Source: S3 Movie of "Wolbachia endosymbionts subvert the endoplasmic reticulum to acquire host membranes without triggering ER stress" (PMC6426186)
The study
The authors put the wMel strain of Wolbachia, a bacterium that lives inside host cells, into two Drosophila melanogaster cell lines. They examine how the bacteria relate to the endoplasmic reticulum (ER) and Golgi apparatus, and test for ER stress.

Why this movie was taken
It is part of the live imaging of bacteria and ER together, in an infected 1182-4 cell (1182-4Wb; a haploid line without centrioles, derived from fly embryos). No drug treatment is mentioned. Magenta is SYTO 11, a live DNA dye that preferentially stains Wolbachia; cyan is ER-tracker, which binds potassium-channel receptors on ER membranes. Single panel, confocal, at a surface focal plane, chosen because tubular ER is better resolved there. Images are 5 s apart; the methods give stacks of three planes 0.5 µm apart, but whether they are projected here is not stated. 14 frames, no printed clock. Scale bar 5 µm. White and green arrows were added by the authors; the movie caption does not explain them.

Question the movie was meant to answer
How are the bacteria and the ER positioned relative to each other, and how does each behave over time?

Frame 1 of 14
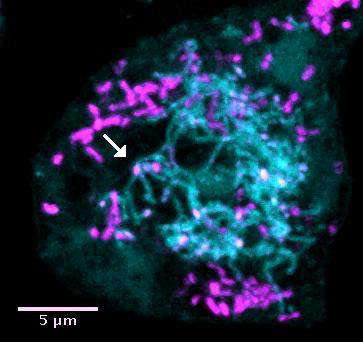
This Drosophila cell shares its cytoplasm with wMel Wolbachia, bacteria that live inside host-derived membrane and depend on the host for nutrients. The ER is one continuous membrane system of sheets and tubules that makes proteins and lipids. In other animal cells its tubules extend, slide and fuse within seconds, largely along microtubules, so 5 s sampling should catch remodelling. The movie asks whether the bacteria sit on this network and whether they move with it.

At this surface plane, ER-tracker shows a dense meshwork that loosens into single tubules and branch points, some bordering dark, ER-free spaces, probably vacuoles or other large organelles. SYTO 11 marks Wolbachia as short rods, some end to end, perhaps dividing or simply touching. The population is split: many bacteria crowd into peripheral clusters where little ER is resolved, while others lie within the meshwork or along its tubules. Near the arrow, two bacteria sit on a branching tubule at the network's edge.

Where the two signals coincide, bacteria and ER are close, but light microscopy cannot separate membrane contact, enclosure by ER or stacking in depth, and some dye crossover is possible. The bacteria are therefore neither uniformly ER-bound nor excluded from it; one frame cannot show whether neighbours travel together.

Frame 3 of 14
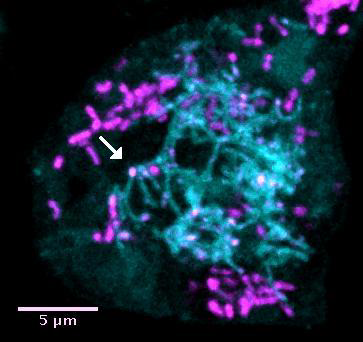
Over these 10 s the ER remodels faster than most of the clustered bacteria travel. At the network's far side, curled tubules give way to straighter, nearly parallel ones, and a tubule now curves around a peripheral bacterium that had no such loop before. Sliding or growth of tubules, probably along microtubules, could do this, although membrane drifting through the focal plane could look similar.

Many Wolbachia keep their place to within a few tenths of a micrometre, but several pivot, including a lone rod at the cell edge and one beside the lower cluster. At the arrow, both bacteria stay on the same ER, but they follow it unequally. In the first 5 s the tip and both bacteria shift together by 0.15 to 0.2 µm. In the next 5 s the tip swings about 0.3 µm outward with the outer bacterium, while the inner one moves less than 0.1 µm. Tethering of the outer bacterium to the tip fits, but so would local flow.

The clusters are not ER-free: thin tubules reach the lower one throughout, refining my earlier description. Contact therefore seems to persist at some sites and form anew at others.

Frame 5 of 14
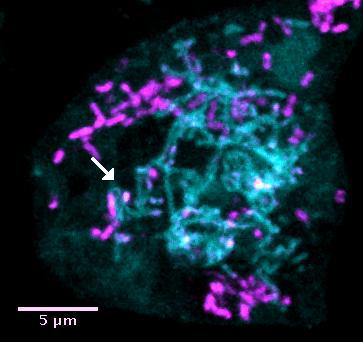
The bacterial pair at the arrow splits up, so sharing an ER tubule does not lock these Wolbachia together. Over the first 5 s the brighter one shifts only about 0.3 µm. In the next 5 s it travels about 1.5 µm toward the neighbouring upright rods, while its partner stays near the ER corner. That averages at least 0.3 µm/s, a burst too directed to look like simple jitter. It is compatible with microtubule motors, which move Wolbachia in fly oocytes (PMC6110520), and also with ER tubules, which can themselves grow at about 1 µm/s (PMC11494354).

The runner keeps a bright ER-tracker signal before and after the run, about twice its partner's although their SYTO 11 is similar. ER membrane therefore probably travels with it, as a wrap or an attached tip. The tubule arm it sat on is gone from the corner, but a second arm still links the corner to the curved tubule where it ends up. It may have slid along the ER, or the first arm may have detached and retracted with the bacterium at its tip; 5 s sampling cannot separate these.

On the network's far side, the parallel tubules become short, wavy segments, by remodelling or by leaving focus, while most of the upper bacterial cluster holds its arrangement.

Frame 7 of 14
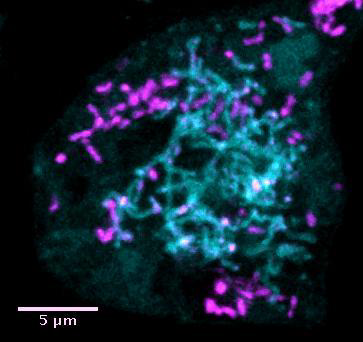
The bacterium that made the fast run now stalls beside the upright rods, while the ER reorganises around it. It backs up about 0.4 µm, then returns by roughly 0.6 µm, with little net travel, as if motor-driven movement had paused or the membrane were jostling it. It keeps its ER-tracker signal and ends at an ER junction. From there, curved tubules lead back to the network, and a narrow loop of ER runs up to the corner where its former partner remains. The two bacteria have separated while the ER beneath them stays connected.

Contact also forms with the bacterium nearly still: near the upper edge, a short ER fragment becomes a curved tubule ending beside one that moves only about 0.1 µm.

On the network's far side, wavy segments lengthen into tubules within 5 s, then some become broad patches, either small sheets or membrane leaving focus. A rod at the lower cluster's rim swings upright, but most of the upper cluster holds. ER remodelling thus continues without comparable bacterial transport.

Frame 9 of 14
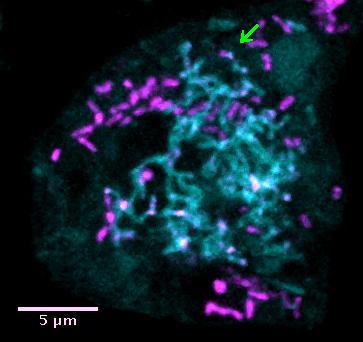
The contact formed last time at the upper edge of the ER now tightens and holds. Near the new arrow, the bacterium shifts about 0.3 µm outward in the first 5 s while an ER tip closes in to lie about 0.4 µm from it; both then move by only about 0.2 µm. The tip also carries its own SYTO 11 spot, as bright as the dimming bacterium and stronger than plain ER of that brightness usually shows. It may therefore be a second, ER-covered bacterium, or the first one tilting so that its end lies under ER. The tubule behind the pair looks broken, then a thin chain reappears toward the main network. Close, shared movement fits tethering, but common flow would look similar.

The former partner of the fast bacterium shifts about 0.4 µm and its ER corner about 0.25 µm the same way, as an ER arch curves around it. The fast bacterium itself stays within about 0.3 µm of its junction.

Elsewhere, the ER remodels independently. Ladder-like tubules in the interior become hairpins and then wavy strands, while most of the upper bacterial cluster holds. A lone rod at the cell edge fades out, probably leaving focus.

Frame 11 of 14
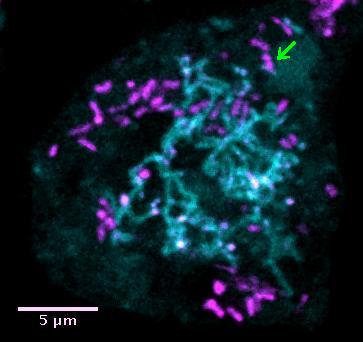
An ER piece now leaves one Wolbachia and reaches another, so such contacts can be exchanged within seconds without carrying either bacterium along. At the upper edge, the ER tip that had lain beside the first bacterium appears about 1.6 µm away after 5 s, against the rod beside it (arrow). The first bacterium shifts by no more than about 0.1 µm and then dims, probably leaving focus. The piece still carries SYTO 11 as well as ER-tracker, and shows no clear link to the thin chain that stays behind. It could be an ER-covered bacterium or a fragment of ER being transported, the end of a sliding or growing tubule, or a different element entering focus. By 10 s it has mostly withdrawn, leaving a small ER-tracker spot at the second rod's end. This weakens my tethering reading: any link was brief.

A long tubule near the lower cluster does something similar: it joins the main network, nearly touches a rod, then swings away while the rod barely moves.

In the interior, the tangled ER opens into straighter strands and loops. In the lower cluster, an end-to-end chain parts into two bacteria, by loosening or by finished division.

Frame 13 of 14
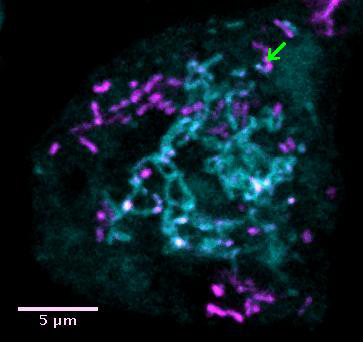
The ER keeps contact with the second bacterium while rearranging around it, so an ER–Wolbachia association can outlast the shape of the membrane that makes it. At the arrow, ER-tracker first extends past the rod's outer end, then within 5 s lies as a short piece on the side facing the network, while the rod shifts only about 0.1 to 0.2 µm. The membrane may be pivoting about an attachment, or a different tubule may have come into focus. Some ER has now bordered this rod for about 15 s, so "brief" fits the first contact better than this one.

Near the lower cluster, the long tubule kinks and then largely disappears, by retracting or leaving focus. Elsewhere, a small closed loop appears at a branch point, probably through tubule fusion, which atlastin drives in other fly cells. The interior strands blur into a broader patch.

The two lower-cluster bacteria that parted now lie end to end again, making completed division a less likely explanation than loosening.

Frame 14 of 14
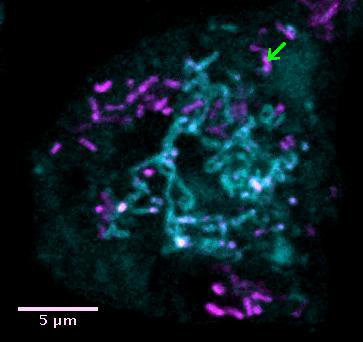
The ER simplifies its layout over the last 5 s while the Wolbachia inside it barely move. Below the branch point, two tubules that had been joined by a short crossbridge now converge on one junction, and the small loop above narrows. Junction sliding with ring closure, a known way for ER polygons to be lost (PMC11494354), would explain this. Beside it, the ring below the enclosed bacterium opens: a spot carrying both signals shifts about 0.3 µm outward, and a gap appears between it and the tubule it had touched. The bacterium shifts only about 0.2 µm.

At the arrow, the ER beside the rod largely fades while the rod stays, so that association lasted about 15 to 20 s before ending or leaving focus. The interior patch resolves into strands and rings, suggesting that some earlier blurring was focus.

Overall, ER–Wolbachia contacts here look dynamic: some persist and some are exchanged. Across the movie, bacteria in the network do drift partly with the ER beside them, but not with ER a few micrometres away. Coupling therefore looks local and loose, either through contact or through shared cytoplasmic movement.

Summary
The ER and Wolbachia share this cytoplasm and are only loosely coupled. The ER remodels at every sampled interval: tubules slide, bend, join and part, probably along microtubules, which are not labelled here. Most bacteria that can be followed move about 0.2 µm per 5 s, jittering or pivoting. Many sit in peripheral clusters containing little ER, and the upper cluster largely keeps its layout while it dims. Bacteria within the network rearrange more, and partly drift with the ER beside them.

Two bacteria first share ER at a corner (0–10 s), but only the outer one follows the moving tip closely. That one then runs about 1.5 µm (15–20 s), still carrying strong ER-tracker signal, stalls, and stays within about 1 µm of that site, beside an ER junction, to the end. Its partner remains at the ER corner. At the upper edge, an ER fragment reaches a bacterium around 30 s and lies close against it by 35 s. A piece carrying both signals then appears against a neighbouring rod, about 1.6 µm away, at 45 s. ER borders that rod while changing shape, and mostly fades by 65 s. Some apparent gains and losses may be focus changes or fading dye.

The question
The movie answers this partly. Position is clear at light-microscope resolution: some bacteria lie along or within ER tubules, others in peripheral clusters with little ER nearby (frames 1, 5 and 14). Behaviour depends on place. The far-side ER changes faster than the clusters, whereas the pattern of bacteria inside the network changes about as much as the ER there. Contacts can form, shift or end while a bacterium stays nearly still (frames 7, 11, 13 and 14). Within the network, the steps of bacteria and adjacent ER are correlated (about 0.3), and this falls to nearly zero by 4 µm. Coupling is thus local and partial, and the separation in frame 5 shows it is not obligatory. The movie cannot show whether apparent contacts are physical tethers, enclosure or chance proximity, whether local flow moves both, or which partner pulls. It is one cell, with 5 s gaps and uncertain depth.

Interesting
1. One bacterium makes a fast run with ER-tracker on it, and then stops by an ER junction (frames 5–14). Its partner, similarly bright in SYTO 11, has about half that ER signal during the run and stays behind. This could be motor transport of an ER-wrapped bacterium, or pulling by a growing or retracting tubule. I am confident of the displacement if its identity was kept across frames, but not of the cause. Faster imaging with a microtubule marker, plus microtubule depolymerisation or kinesin and dynein knockdown, would test it.

2. A few very bright spots carrying both signals persist in the interior, the brightest staying within about 1 µm. They could be ER-wrapped bacteria, as electron microscopy shows for some wMel in mosquito cells (PMC10865983), or degradative compartments. Simple SYTO crossover into the ER channel is less likely, because clustered bacteria equally bright in SYTO 11 show little ER-tracker. I am confident they persist but unsure what they are. Single-dye and uninfected controls, lysosome markers and correlative electron microscopy would separate these.

3. The dense ER meshwork becomes sparser, leaving isolated tubules and rings by frame 14. Overall signal also falls, by about 37% for ER-tracker and 58% for SYTO 11, so bleaching or dye loss is a strong candidate for part of this, since faint tubules would vanish first. True remodelling, a light-induced response or focal drift could add to it. I am moderately sure of the thinning in this plane and unsure of its cause. Full-depth stacks at different light doses, in infected and uninfected cells with a genetically encoded ER marker, would help.

